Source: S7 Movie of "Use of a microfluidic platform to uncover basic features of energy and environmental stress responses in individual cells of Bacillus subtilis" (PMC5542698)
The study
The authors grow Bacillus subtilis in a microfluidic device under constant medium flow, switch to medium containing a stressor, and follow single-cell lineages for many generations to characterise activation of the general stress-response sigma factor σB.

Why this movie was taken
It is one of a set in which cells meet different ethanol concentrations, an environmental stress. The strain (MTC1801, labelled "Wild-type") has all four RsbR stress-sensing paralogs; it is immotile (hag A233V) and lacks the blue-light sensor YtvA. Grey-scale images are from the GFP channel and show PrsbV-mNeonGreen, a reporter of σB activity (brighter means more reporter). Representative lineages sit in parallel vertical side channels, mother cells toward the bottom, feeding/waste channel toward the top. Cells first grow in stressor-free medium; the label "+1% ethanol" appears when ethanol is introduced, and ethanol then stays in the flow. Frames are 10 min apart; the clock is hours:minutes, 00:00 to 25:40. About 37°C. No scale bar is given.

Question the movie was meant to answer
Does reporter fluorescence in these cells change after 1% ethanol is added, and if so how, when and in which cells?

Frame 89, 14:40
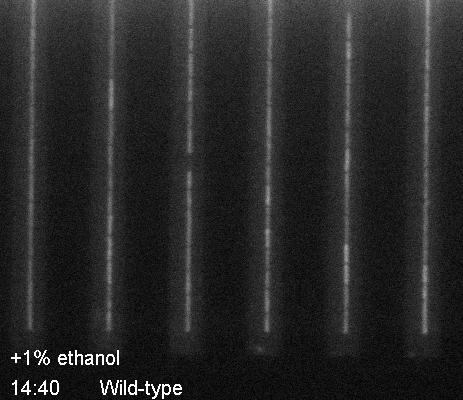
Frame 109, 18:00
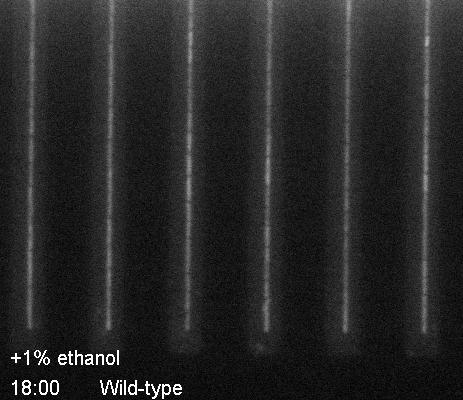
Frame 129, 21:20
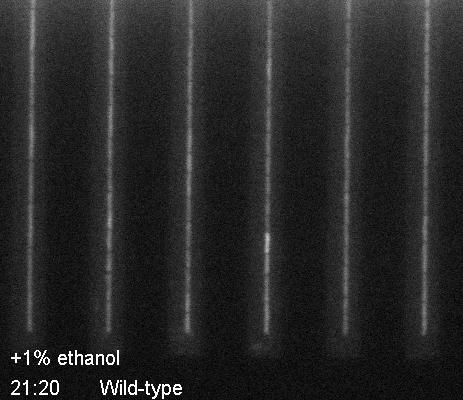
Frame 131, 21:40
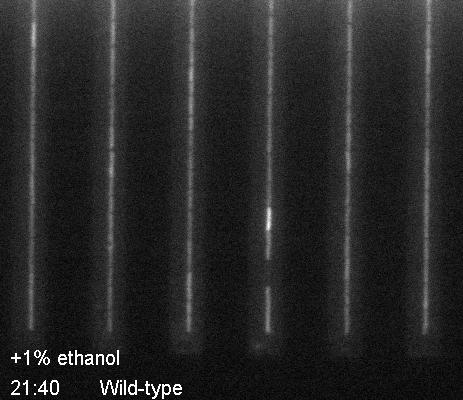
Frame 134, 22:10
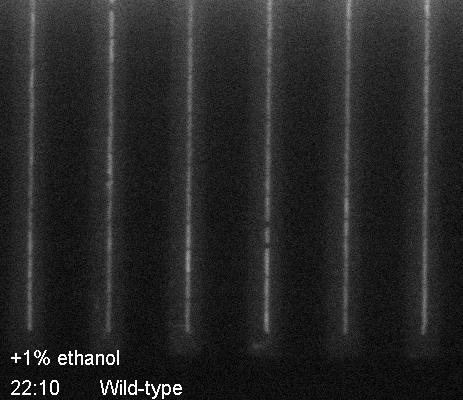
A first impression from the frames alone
A strongly firing cell stops growing, loses its reporter in place, then disappears. Seen: PrsbV-mNeonGreen climbs from 17:00 to 17:30 in a cell that does not lengthen. Most signal is gone by 17:40, a faint remnant stays until about 18:30, and by 18:40 the spot is empty. Known: dilution cannot remove a stable reporter in 10 min. Inference: the cell probably lysed after arrest. The open question is order: σB may answer envelope damage or energy collapse, high σB may accompany a terminal state, or arrest alone may concentrate basal reporter. The background describes σB only as a protective response, so a pulse preceding death deserves a proper count.

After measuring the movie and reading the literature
A brightening, stalled bacterium loses its glow and disappears
One bacterium at the bottom of its channel nearly stopped growing, brightened for about 40 minutes and then abruptly lost its fluorescent protein; most of the rise can be explained by protein no longer being diluted by growth, and the authors had already set aside such death-linked peaks as spurious.

Two tests that would decide this could not be run: the movie has no membrane or phase image to show lysis, and no constitutive reporter to separate gene activation from lost dilution.

The observation itself is real. The innermost cell of the third lineage was steady at 71.5 units until frame 102, divided, then lengthened only from about 14 to 17 pixels while its column expanded 1.23-fold every 10 minutes. It rose through 94, 110, 112 and 129, then lost 56% in one frame. A narrow remnant stayed in place, faded, and was gone by frames 113-114. Registration was stable, spot width unchanged and no bright cell reappeared. Lysis or leakage is the natural reading, but inferred.

A growing cell holds a stable protein constant by balancing synthesis against dilution. If growth stops and synthesis does not, it brightens with no gene switched up. Arrest alone predicts 86, 101, 116, 131. Allowing for the small elongation, this cell needs 1.25-1.30 times its basal synthesis, range 0.93-1.60. So 'strongly firing' is unnecessary, but not refuted: the first two steps run at about 1.3-1.5 and 2.0 times basal, and a surviving lineage-2 pulse, my positive control, measures only 1.5-1.7. The method separates these poorly. Arrest and rise begin within the same 10-minute interval, so their order is unresolved.

A second stalled cell, lineage 4 frames 128-134, goes against arrest alone: its early production is about two to three times basal before it loses signal. Its column moved and its peak clipped. That leaves one cell of two compatible with arrest alone.

A rise does not usually precede loss. Of 13 pole-loss candidates in five movies, three peaked at least 1.8-fold over baseline; ten did not exceed 1.42-fold. Two of the three are RsbRC-only cells, which pulse often, and some candidates may be displaced columns. None of the four measurable other movies gave a clear match for the full sequence. Losses also occur before ethanol.

The paper anticipated the event. Its Methods say spontaneous cell deaths were associated with spurious reporter peaks and such lineages were removed; the 1% ethanol set shrank from 55 to 28, and Figure 3 shows only curated traces. The 2022 follow-up repeats the sentence. The figures opened, S3 and S6-S11 included, show no such event. What remains is the single-cell timing and a dilution estimate that makes these peaks unsurprising. The authors' red mNeptune channel would decide whether dying cells make extra reporter.

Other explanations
1. True sigma-B rise accompanying damage before death (about 35%). For: above-prediction first steps here; lineage 4 frames 128-132, a non-lengthening cell (about 21-26 px), rises 83, 114, 138, 144, 149, its first interval 1.8-2.8 times and its next 2.2-3.2 times basal (depending on the baseline chosen), before losing signal at 133-134. Its column moved and its peak clips at 255, so tracking is less sure. Against: this cell's range includes 1.0.
2. High sigma-B itself marks or causes a terminal state (about 5%). Against: the lineage-2 mother pulsed to 105 while elongating and survived; two very bright RsbRC-only mothers were still present at the end. For: one RsbRC-only bright, slowly growing pair held about 200 units for over ten frames and then vanished in one frame without remnant.
3. Displacement, ejection or focus (about 5%). Against: septum and remnant stay in place, width constant. It does explain some other candidates, such as the blurred delta-rsbU frame 150 and probably RsbRA-only frame 89.
4. Light damage or prophage as cause of death: untestable here; in-place losses also occur before ethanol (frames 31-33 and 47-48).

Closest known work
Nearest: PMC5542698 (source, passages and figures opened): death-associated reporter peaks, called spurious. Left over: the timing in one cell and the dilution estimate.
PMC9765535 (Hamm 2022, passages opened): same reporter, same curation sentence, no analysis in the passages read.
PMC10900884 (passages opened): sigma-B profiles and fitness; no single-cell death sequence in those passages.
PMC13729185 (passages opened): non-growing small B. subtilis ytr-mutant cells that later lyse; same arrest-then-lysis order, no sigma-B reporter in passages read.
Not opened (search result only): PMC3869158, E. coli losing cytoplasmic GFP, some staying phase dark; PMC7193368, violet/blue light arrests growth; PMC10431680, sigma-B pulsing.

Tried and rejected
Drift, focus, repeated frames, clipping: rejected for this cell. 'A pulse usually precedes loss': not supported; of 13 scored pole-loss candidates in five movies (main plus four; automated list, some may be displacement), 3 peaked at least 1.8x their own baseline in the last five frames and 10 were at 1.42x or below. Two of the 3 are RsbRC-only; one of the 10 (RsbRC-only frame 141) had an earlier pulse outside the window. Mid-column gaps at frames 86, 114, 152 follow no obviously bright cell by eye, not measured. A crude scan for rises above the arrest bound was unusable: it flags divisions, neighbours entering the zone and refilling after loss (143 frame-window hits, not independent). DMSO: too dim. Delta-rsbU as a test of pathway dependence: 1.24-1.29x, z 1.5-1.9, inconclusive.

